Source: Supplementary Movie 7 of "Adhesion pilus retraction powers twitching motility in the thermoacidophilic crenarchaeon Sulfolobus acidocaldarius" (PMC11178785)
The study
The authors film living cells of the heat- and acid-loving archaeon Sulfolobus acidocaldarius on glass at high temperature (normal growth temperature 75 °C). They compare strains lacking parts of its type IV pilus systems, to ask how surface filaments relate to the way cells behave on a surface. Archaea lack PilT, the ATPase that retracts pili in most bacteria.

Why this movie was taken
It examines a ΔaapA strain. The aapA gene lies in the operon for the adhesion (Aap) pilus and encodes a pilin of unclear function, proposed to be a minor pilin. Surface-exposed lysines were labelled non-specifically with Alexa Fluor 568 NHS-ester, so cell bodies and any labelled surface filaments can show; in the paper, thin fibres seen with this dye are identified as pili. Single panel, instant structured illumination microscopy (iSIM), shown in what appears to be inverted contrast (dark = more fluorescence). One frame every 0.5 s; printed clock 0 to 40 s. Scale bar 2 µm.

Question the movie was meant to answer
In cells lacking AapA, are filaments visible, and what do the filaments and cells do over time, if anything?

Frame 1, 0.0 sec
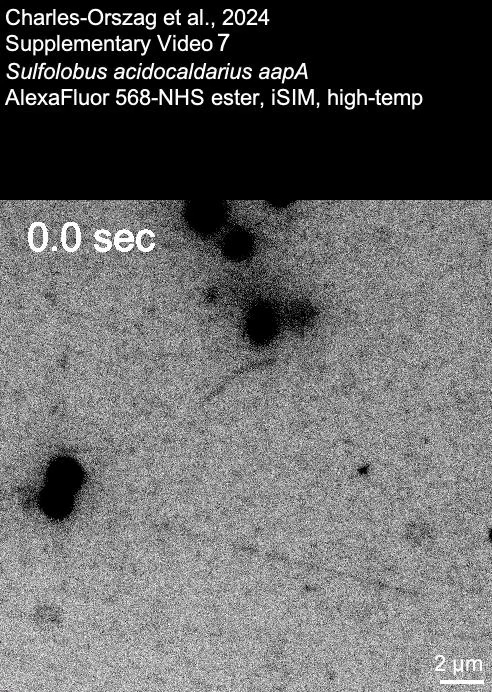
Sulfolobus acidocaldarius is a roughly 1 µm coccoid archaeon with a single membrane under a glycoprotein S-layer. Its adhesive (Aap) pili are helical polymers of small pilins. From other work, a peptidase trims the prepilins, and the ATPase AapE, with the membrane protein AapF, drives them from the membrane into a growing fibre. Bacteria usually retract such fibres with PilT, which archaea lack, so any shortening here would need another explanation. This strain lacks AapA. If AapA is a minor pilin, it might help start, cap or regulate the fibre, and the movie tests whether fibres form and act without it.

At the start, fibres are present without AapA. One gently curved filament, about 4 µm long, ends close to a cell in the upper cluster, and a fainter, straighter one, about 8 µm long, lies apart from any obvious cell. Both are probably pili, though the dye labels any exposed lysine and cannot by itself exclude archaella or threads. Neither can be traced clearly into a cell, so they may be anchored, shed or stuck to the glass. The cell bodies label far more strongly, and two are pressed together as a pair, either dividing or simply touching. One frame cannot show whether anything extends, retracts or pulls.

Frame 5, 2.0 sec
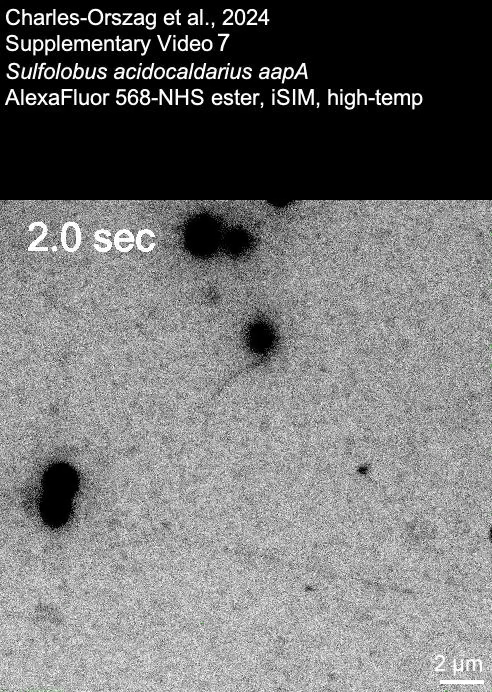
The ΔaapA cells are moving over the glass, and the displacement is real because the small spots stuck to the surface stay put. The cell beside the curved filament moved about 0.7 µm toward it, fastest in the first half second and then slowing, until the filament's near end met the cell's edge. The filament stayed roughly in place, so the gap closed mainly because the cell moved. That would fit a pull on a surface-bound pilus, but the contact does not prove attachment, and part of the fibre may now lie under the cell.

A larger neighbour also shifted by about 1 µm, mostly at the start, and the distant pair shifted less while turning slightly. Several cells moved the same way, so flow on loosely tethered cells could explain this as well as pilus activity. A hazy body beside the first cell vanished within 0.5 s, probably a cell leaving focus. The long filament grew fainter without clear shortening, so bleaching or a focus change is likelier than retraction.

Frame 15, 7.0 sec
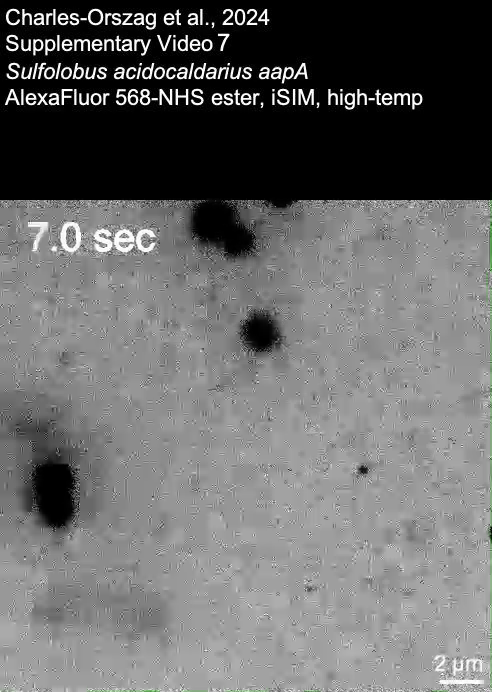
The attached ΔaapA cells are jiggling and pivoting within about a micrometre of where they sit, as cells held by short or flexible tethers would. The larger upper cell made one step of roughly 0.5 µm between 3.0 and 3.5 s, then stayed near its new place while its smaller neighbour hardly moved. The distant pair swivelled between 4.5 and 5.5 s. The cell beside the curved filament backed away by about 0.3 µm, so its earlier approach was not the start of sustained pulling. These differing directions and times fit a single steady flow poorly; thermal motion on tethers, local flow or filament activity all remain possible.

An apparently unattached cell came in at the field edge around 5.5 s and covered roughly 3 µm in the next half second, heading toward the distant pair's side. A blurred body about 9 µm farther that way at 6.5 s may be the same cell, and only hazes remained at 7.0 s. It was either swimming or drifting.

The curved filament was still visible near its cell at 3.0 s. Both filaments then faded as compression smoothed away faint detail, so their loss is not evidence of retraction.

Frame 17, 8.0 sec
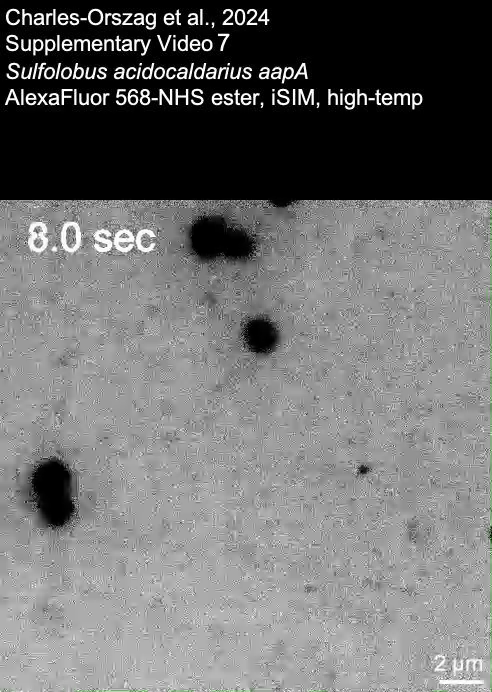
The ΔaapA cells are still held near the glass but can pivot, most clearly in the upper cluster. Between 7.5 and 8.0 s the larger cell there swung about 0.7 µm toward the rest of the field, while its smaller neighbour shifted only about 0.2 µm and stayed in contact. This unequal motion suggests the large cell turned about a nearby anchor or its neighbour. A single abrupt step after half a second of near stillness could come from a tether slackening or slipping, a local current, or a filament's pull, and no visible fibre spans the path to show which.

The cell beside the curved filament moved about 0.3 µm and then partly returned, which looks like tethered jiggling, not directed travel. A very faint streak beside it may be the same filament, supporting the view that its earlier fading was not retraction, but it is too weak to measure. The distant pair hardly moved; its waist is clearer, probably because image detail recovered, so this is not evidence of division progressing.

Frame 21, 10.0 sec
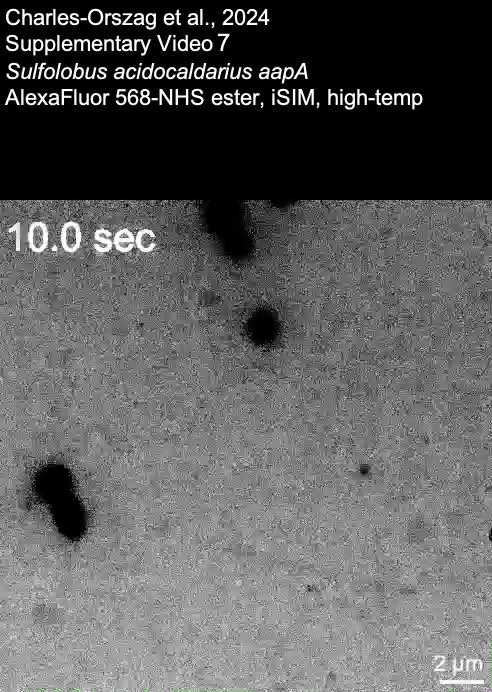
The ΔaapA cells held at the surface are now clearly pivoting about local anchors. In the upper pair the smaller cell stays put while its larger partner, nearly still until 9.0 s, swings around it by about 1 µm over the next second. This supports the earlier pivot reading and puts the anchor at or under the smaller cell. The swing carries the larger cell back away from the field, so its earlier inward step was not sustained pulling.

In the distant pair one cell barely moves while its partner swings about 0.5–0.8 µm, more gradually. The pair also looks longer, but over 2 s a tilted pair settling flatter onto the glass is likelier than division progressing. The single cell moves out and back by about half a micrometre.

These uncoordinated, partly reversing motions fit passive pivoting on tethers, though local flow remains possible. Only faint streaks hint at filaments around 8.5–9.0 s, and the darker background at 10.0 s makes their absence uninformative.

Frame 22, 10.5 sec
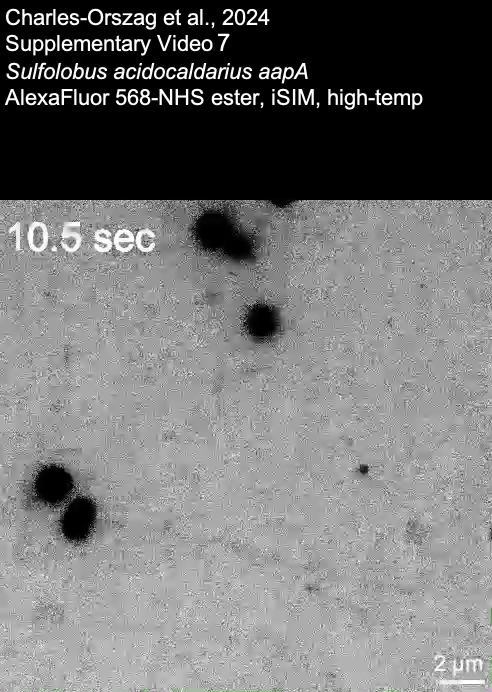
The ΔaapA pairs keep pivoting about local anchors. In the upper pair, the larger cell swings another half micrometre or so around its almost stationary smaller neighbour, now sideways and partly back toward the field. This reversal within half a second of its outward swing fits a loosely held cell rocking on a flexible tether better than a steady pull by one filament. The single cell shifts only about 0.3 µm, within its usual jiggle.

In the distant pair, the upper cell stays put while its partner shifts about 0.3 µm and its long axis tilts, opening a clear notch between them. The two can therefore turn against each other, as touching cells or daughters on a narrow bridge could. The background also brightened, which sharpens the notch, so this does not show separation.

Faint streaks near the single cell and the distant pair may be filaments, but none can be traced to a cell or linked to these movements.

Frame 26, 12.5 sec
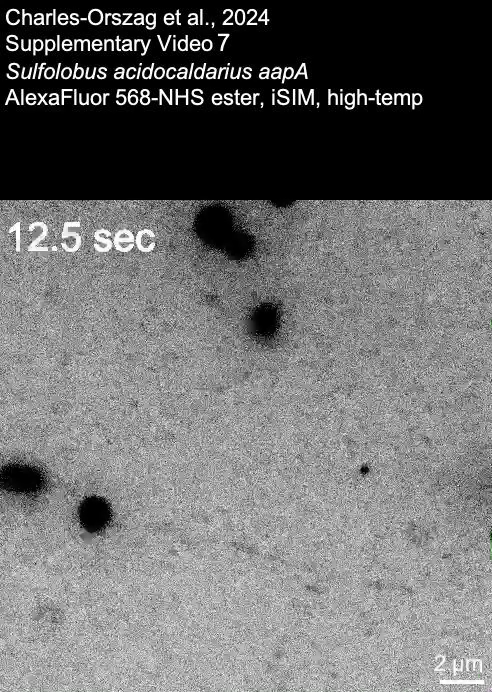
The distant ΔaapA pair comes apart, probably because one cell is being pulled along a filament. The partner moves away at about 0.4 µm/s, wobbling slightly sideways, while the upper cell barely moves, so their centres go from roughly 1.9 to 2.3 µm apart by 12.0 s. The partner heads along the line of the long filament seen at 0 s, whose broken stretches can now be followed from near its edge to the same far end, about 15 µm away. A pilus stuck to the glass and shortening at its cell end would stay in place like this while its cell advanced, though gaps leave the connection unproven.

Then, within half a second, the upper cell jumps about 1.3 µm the other way, leaving them about 3.7 µm apart, while the partner keeps its pace. The upper cell's anchor, a weak contact or a narrow division bridge probably gave way. The earlier lengthening, which I put down to a tilted pair settling flatter, was probably the start of this parting.

The upper pair stays nearly still and the single cell moves about half a micrometre and back, arguing against a field-wide current, though not local flow or swimming.

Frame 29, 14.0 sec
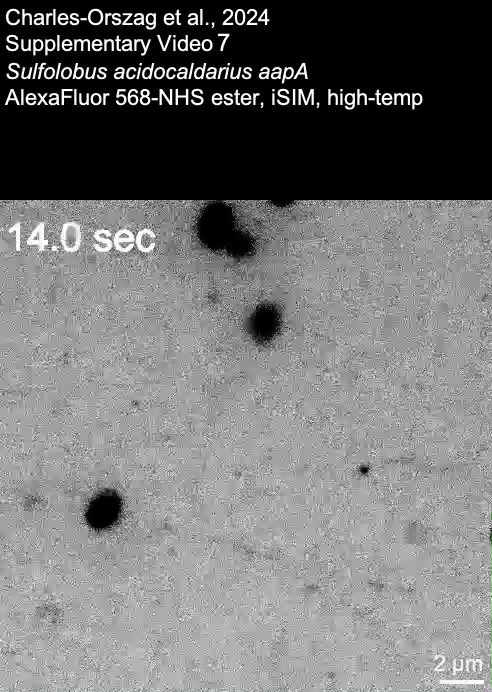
The outer cell of the distant ΔaapA pair has now left, and its partner travels on the opposite way. The outer cell disappears between 12.5 and 13.0 s from beside the field edge, toward which it had jumped, and does not return by 14.0 s. After a parting that took about 2 s, this favours loss of its hold. Free of the surface, it could have swum off with archaella or drifted; it could also still be tethered just outside the field or have left focus. A faint patch now visible near its old position may be left-behind material or a stain its glow had hidden.

The partner pauses briefly, then advances about 0.5 µm from 13.0 s, away from the departed cell, becoming more oval, probably by tilting. The long filament ahead of it stays where it was, so a pull along it remains plausible. The single cell shifts about 0.3 µm and returns, and the upper pair barely moves, so no common current is evident.

A faint streak below the single cell lies where the curved filament was at 0 s, so that filament has persisted on the glass. Another lies beside a stuck spot at 14.0 s and may also be a filament.

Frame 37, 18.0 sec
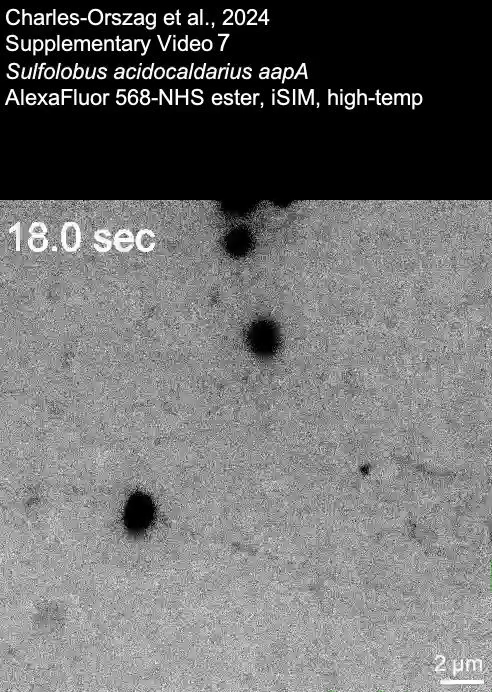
The remaining cell of the distant ΔaapA pair is travelling along a filament. It covers about 1.6 µm in 4 s, away from its lost partner, at a steady 0.4 µm/s, while swinging up to a micrometre to the side, most widely near 17.0 s. Ahead of it the broken fibre, clearest at 14.5-15.0 s, lies along its course, and a short stub shows at its leading edge at 16.0 and 17.5 s. The fibre's far part stays fixed on the glass, so the distance from cell to far end falls from about 14.8 to 13.2 µm. Steady forward motion with sideways wobble fits a cell hauled in on a long, surface-bound pilus, and would mean that such motion without AapA is possible. Gaps in the fibre leave the connection unproven, and dragging on a loose tether is not excluded.

The single cell steps about 0.6 µm by 15.5 s, then jiggles. After 16.5 s the larger upper cell swings outward around its steady neighbour, opening a gap by 18.0 s. These differing motions argue against one common current.

The streak beside the stuck spot persists, so it is probably a surface-bound filament.

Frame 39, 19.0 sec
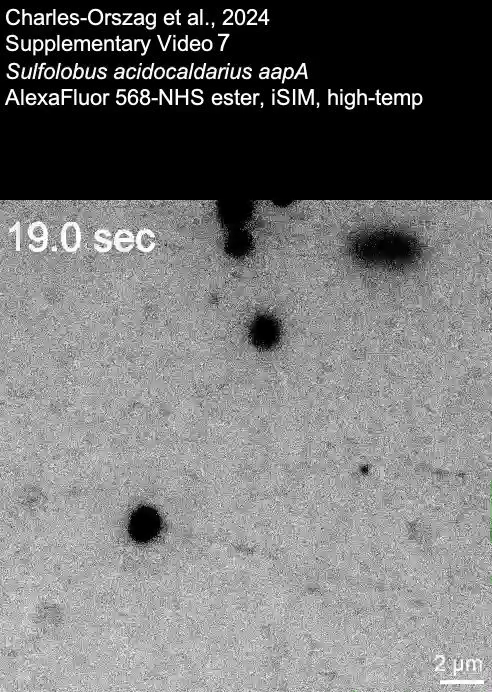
An unattached ΔaapA body has entered beside cells that remain held near the glass. Clipped by the field edge at 18.5 s, it is about 4-5 µm farther in at 19.0 s, far faster than any held cell. Its soft stretch along its path suggests blur during exposure, though it could be two cells. Archaellum-driven swimming or drift could carry it; its neighbours do not follow. It moves in the opposite sense to the surviving cell of the distant pair, so a current carrying this body would not explain that cell's travel.

The larger upper cell swings back against its steady neighbour by 18.5 s, closing the gap, so that was another pivot, not detachment. The single cell shifts about 0.3 µm.

The surviving cell swings about 0.7 µm sideways in the first half second, then steps 0.3 µm, but its advance along the fibre stays at its usual pace, about 0.35 µm in 1 s. The sideways swing is therefore wobble on top of steady travel, and does not count against a pull along the fibre. The fibre ahead, clearer at 18.5 s, stays in place, with a gap between its visible part and the cell.

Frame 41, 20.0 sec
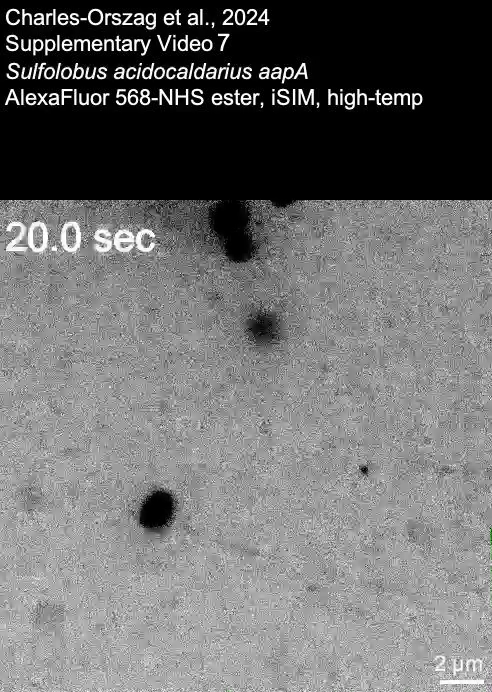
One ΔaapA body passes the upper pair and another cell dims, in different ways. The unattached body covers about another 4.5 µm in half a second, roughly 9 µm/s, and reaches the upper pair at 19.5 s. It is gone by 20.0 s, leaving only haze on the pair's far side, perhaps the body out of focus. Such a brief encounter suggests it did not stick. Its speed would suit archaellum-driven swimming, but drift remains possible. The pair shifts inward only about 0.3 µm.

The single cell steps about half a micrometre away from the pair, then returns as a dim, blurred body. Its fading within half a second, while other cells stay strongly labelled, argues against bleaching. It probably lifted off the glass, either still tethered or newly released; the haze could also be residue left behind.

The surviving distant-pair cell advances about 0.4 µm along its fibre while swinging about 0.75 µm across it, back from the other side. The forward pace is unchanged, so these swings look like wobble at the end of a tether. The fibre stays fixed on the glass as the cell closes on its far end, as expected if the pilus is stuck down and shortening occurs at the cell.

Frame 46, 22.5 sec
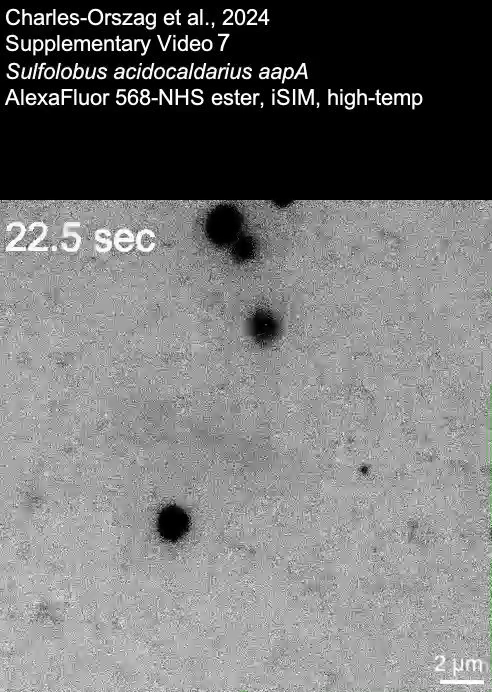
The single ΔaapA cell is still tethered. It regains strong label by 20.5 s about 0.7 µm nearer the upper pair, lingers there while gradually blurring, then swings about 0.9 µm back by 22.5 s to where it had dimmed at 20.0 s. That dim body was therefore the cell itself, probably tilted or lifted on a flexible hold, not residue or a released cell.

The surviving distant-pair cell keeps travelling along its fibre at an unchanged pace, advancing about 0.85 µm in 2.5 s and rounding up at the end, probably by tilting. Its sideways swings have become much smaller, about 0.1-0.2 µm per frame. Less wobble is what a shortening tether would allow, though a cell pressed closer to the glass would also wobble less. The visible fibre ahead stays in place until it becomes too faint to follow at 22.5 s.

In the upper pair, the larger cell pivots about 0.5 µm by 21.5 s, and the smaller, usually steady cell shifts about 0.3 µm and dims, so its anchor has some give. The haze beside them clears, fitting a passing swimmer or drifter.

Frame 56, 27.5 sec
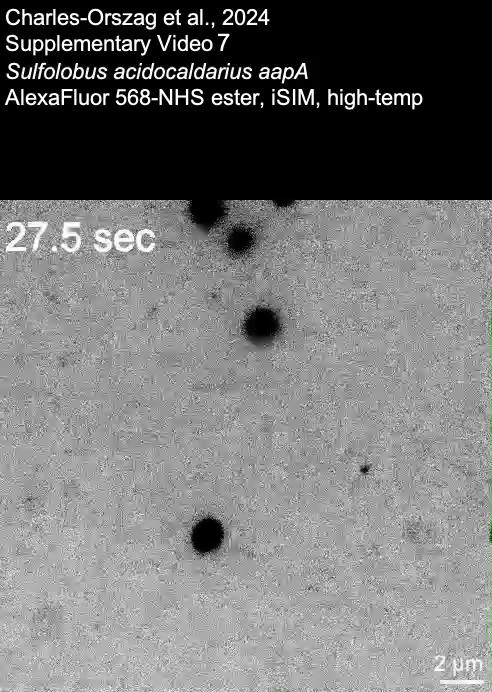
The surviving cell of the distant ΔaapA pair keeps travelling one way while its neighbours rock on tethers. It covers about 1.6 µm in 5 s at an even 0.33 µm/s, without reversing, and stays within about half a micrometre of the long filament's line. It elongates slightly near 24.0 s, probably by tilting. Such even, guided travel is hard to explain by thermal jiggling about a fixed anchor and fits a sustained pull along that filament. Faint marks ahead of it lie on the same line and stay in place, though no unbroken fibre can be followed into the cell. Drag on a loose tether or local flow remains possible.

The single cell twice swings about 0.7 µm toward the upper pair, blurring at 23.5 and 26.0 s and returning well labelled, which supports reversible lifting on a flexible tether.

The larger upper cell pivots around its nearly stationary neighbour, then jumps about 0.8 µm outward between 25.0 and 26.0 s. The resulting gap persists to 27.5 s; an earlier one closed, so this is not yet detachment.

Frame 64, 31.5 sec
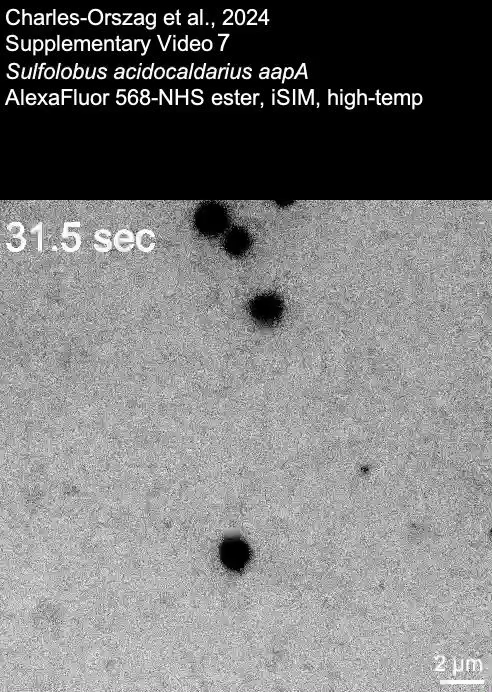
The surviving cell of the distant ΔaapA pair keeps travelling along the long filament's line, about 1.4 µm in 4 s at 0.35 µm/s, while its neighbours rock back and forth. It stays within about 0.4 µm of that line and by 31.5 s covers the place where the clearest stretch of fibre lay, so the gap I noted earlier has closed. Reeling in of a surface-bound pilus would look like this. But the cell may simply cover the fibre, and the part beyond is now too faint to show whether it is under tension. Drag on a loose tether or local flow is not excluded.

The single cell makes its widest recent swing, about 1.3 µm toward the upper pair by 30.0 s, then returns about half that by 31.5 s. It stays well labelled for most of it, so this swing ran mainly along the glass, without the lifting suggested by its earlier blurring.

The larger upper cell moves unevenly back to touch its nearly stationary neighbour, so its earlier outward jump was another pivot, not detachment.

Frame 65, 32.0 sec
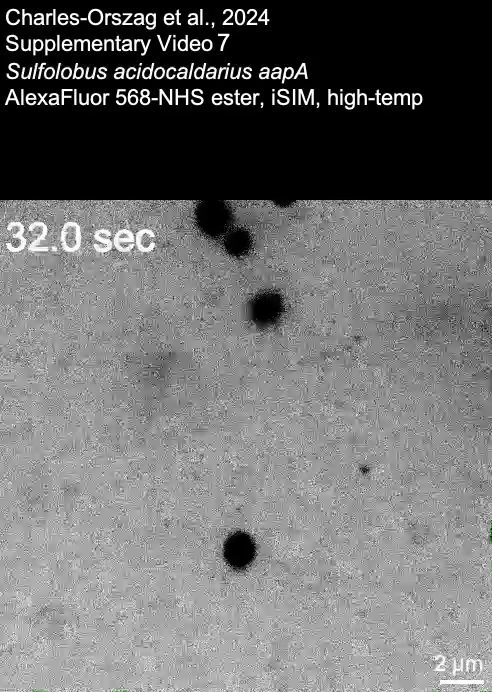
The travelling ΔaapA cell moves again while the cells nearer the field edge barely shift. The survivor of the distant pair steps about 0.3 µm in half a second, within its earlier pace, and stays round and strongly labelled, so it remains close to the glass. A pull, drag on a loose tether or local flow could each produce so short a step, and no fibre joins the cell to show which.

The larger upper cell moves only about 0.1 µm and still touches its neighbour. The single cell stays put with a softer flank, perhaps tilting slightly, so its return swing has paused.

A faint broken streak about 2 µm long appears beyond the single cell, possibly a surface-bound filament. Background texture changed in the same half second, so its appearance is not evidence of growth. Two diffuse hazes, one on either side of the field, may be cells passing above focus, or the same background change.

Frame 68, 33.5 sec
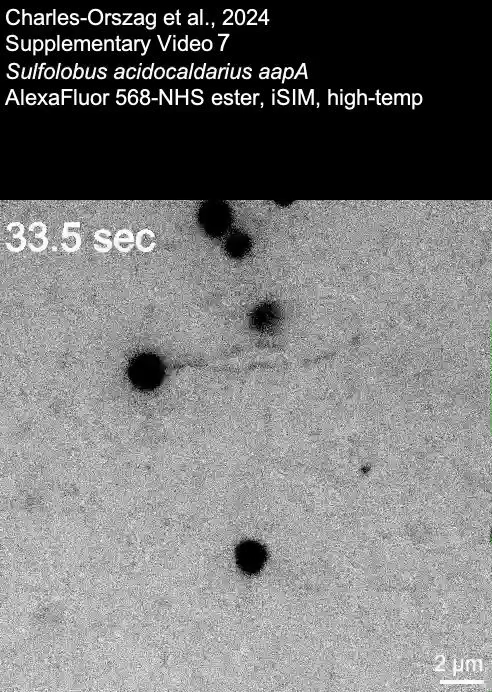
A ΔaapA cell settles onto the glass and shows this movie's clearest link between a cell and a long filament. It appears within half a second about where one diffuse haze lay, then sharpens by 33.5 s, so that haze was probably this cell above focus. The filament, probably a pilus, is first traceable for about 7 µm with a 2 µm gap before the cell; by 33.5 s it reaches the cell's edge, broken and slightly wavy.

Its far end coincides with the faint streak I noted at 32.0 s, so it may have caught the glass before the cell came down. The remaining length probably dropped into focus as the cell settled, more likely than growth. The cell's only clear step, about 0.5 µm, runs across the filament and its far end stays put, so no retraction is visible. A second short strand near the single cell could belong to either cell.

The single cell dims, recovers and dims again, while the travelling cell keeps its course at about 0.4 µm/s.

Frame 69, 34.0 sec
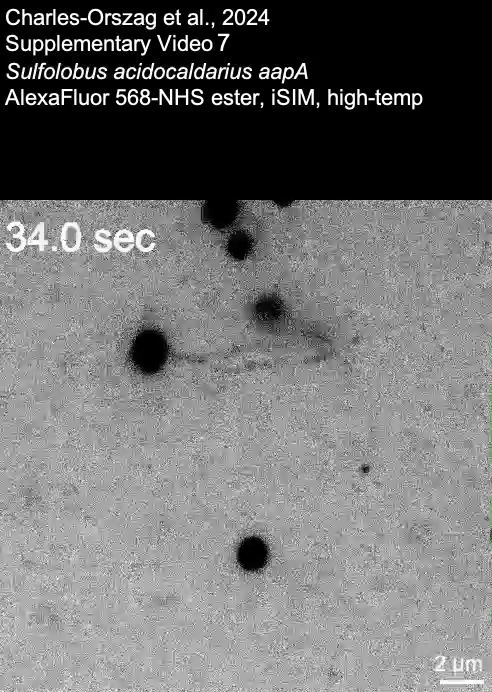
The newly settled ΔaapA cell swings about 0.9 µm across the line of its long filament, and the fibre's near end shifts roughly 0.4 µm the same way while its middle and far end barely move. This strengthens the case that the fibre is attached to the cell and held on the glass farther out. The fibre still spans about 7 µm, and the cell moves sideways, not along it, so nothing suggests retraction. The cell's longer outline probably reflects tilting or motion during exposure.

A second faint strand now slants from near the dim single cell to the fibre's far end. It may be that cell's own filament crossing or sticking to the first, or one fibre bending back. Such a link could tether both cells, but it is broken and has lasted one frame.

The single and larger upper cells shift about 0.4 µm, and the travelling cell about 0.2 µm, broadly the same way past a stationary stuck spot, so a brief local current is plausible here.

